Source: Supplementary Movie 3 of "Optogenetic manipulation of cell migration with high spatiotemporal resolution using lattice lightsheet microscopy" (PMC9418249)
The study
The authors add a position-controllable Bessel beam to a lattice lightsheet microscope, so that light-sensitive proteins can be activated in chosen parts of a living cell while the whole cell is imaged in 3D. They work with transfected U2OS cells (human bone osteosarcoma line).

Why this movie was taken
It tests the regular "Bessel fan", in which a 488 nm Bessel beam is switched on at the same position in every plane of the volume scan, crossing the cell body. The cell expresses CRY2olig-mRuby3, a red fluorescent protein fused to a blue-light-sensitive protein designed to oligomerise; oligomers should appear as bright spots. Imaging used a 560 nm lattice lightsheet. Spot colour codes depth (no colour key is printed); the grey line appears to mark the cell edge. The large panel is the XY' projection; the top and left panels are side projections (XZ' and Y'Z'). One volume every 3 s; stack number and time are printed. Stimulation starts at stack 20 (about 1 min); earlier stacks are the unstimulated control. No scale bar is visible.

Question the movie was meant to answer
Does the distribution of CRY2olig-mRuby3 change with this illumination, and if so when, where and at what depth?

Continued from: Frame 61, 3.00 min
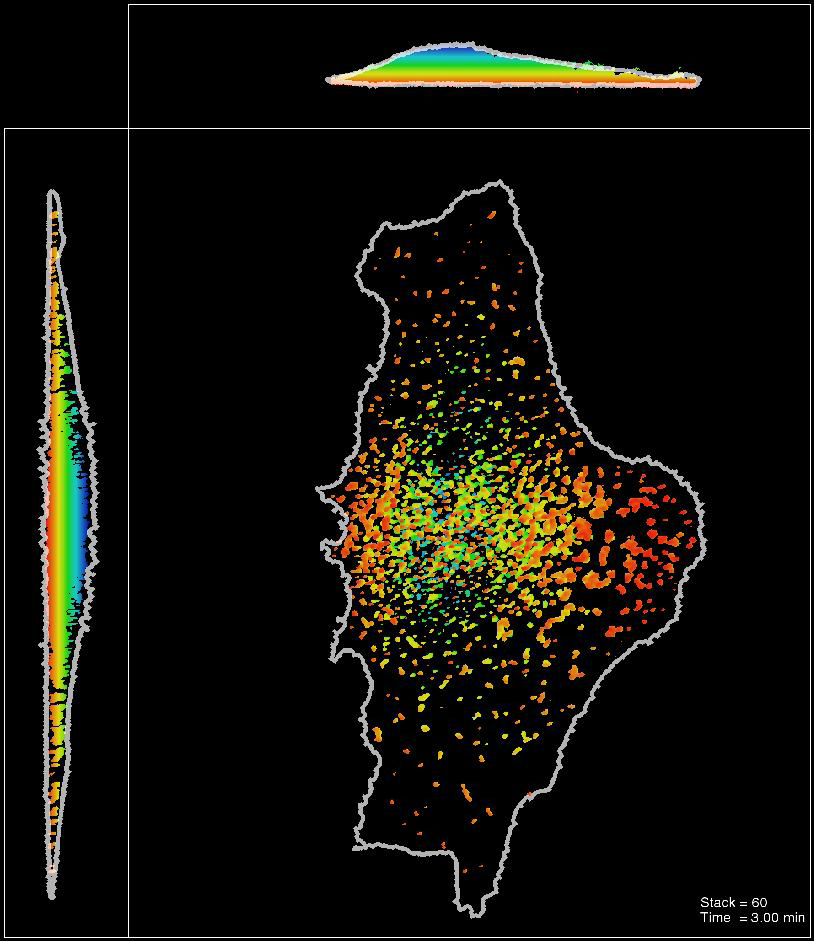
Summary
CRY2olig-mRuby3 acts as a light-gated glue: from other work, blue light changes its conformation and exposes surfaces that bind other CRY2 molecules. Before stimulation, the U2OS cell showed only a few small spots (0.00 min), and 560 nm imaging produced no build-up. The protein was nevertheless dispersed through cytoplasm and nucleus, as an intensity recording of the same cell shows (Supplementary Movie 1). A few dozen spots, mostly over the nucleus, appeared in the first stimulated volume (1.00 min), and hundreds filled a band across the cell body in the second (1.05 min). The zone widened by 1.10 min. Small clusters reached nearly to the first arm's tip at 1.35 min, and far into the second arm by 1.55 min. Dispersed protein in both arms fell by about a third before clusters appeared there, so the band probably trapped molecules diffusing in while activated ones diffused out and nucleated clusters. Fronts stalled by about 1.75 min, and growth of existing clusters took over. Clusters in the thin margin then coarsened, joined and exchanged partners. By 3.00 min assembly was near a plateau, with only about a tenth of the dispersed protein left in the arms.

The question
Yes, the distribution changes, and the movie shows when and where clearly. Few spots are present at 0.00 min; a dense band crosses the cell body at 1.05–1.10 min, and by 1.55 min clusters occupy both arms. At 2.35 and 3.00 min they remain densest around the band. Clusters lie at all depths from the coverslip side nearly to the upper surface in the thick body, and only low in thin regions, so depth mostly follows cell shape. They form in the nucleus as well as the cytoplasm, but sparsely over nucleoli.

The mechanism is answered only partly. The jump from the first to the second stimulated volume, the spread, the coarsening and the loss of dispersed protein all support oligomerisation; direct 488 nm excitation of mRuby3 is too weak and too constant to explain them. Stray light, faint side lobes and thresholding could still shape the spread, and this is one cell without a light-insensitive control.

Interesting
1. The second arm lagged the first by about 6–12 s, although dispersed protein fell in both arms together. The second arm started roughly a tenth dimmer, so slightly lower concentration could have delayed nucleation; uneven stray light could too. The delay is clear; its cause is not. Moving the beam in the same cell, or comparing cells with matched expression, would separate these.

2. The lasting spot-poor patches match nucleoli, so they reflect low local protein rather than exclusion from the nucleus; I am fairly sure of this. On the second-arm side of the beam, clusters over the nucleus stayed less than half as large as those in the neighbouring cytoplasm, but not on the first-arm side. Chromatin could restrict their growth, with low confidence, since depths overlap in projection. A nuclear marker and single-plane cluster analysis would test it.

3. Joined clusters bent, let go and rejoined at their ends without rounding up, in the intensity recording too. This could mean solid-like or gel-like aggregates with weak end contacts, pulled by cytoskeleton or flow. I am moderately sure of the rearrangements and unsure of their cause. FRAP of single clusters, with and without nocodazole or latrunculin, would help.

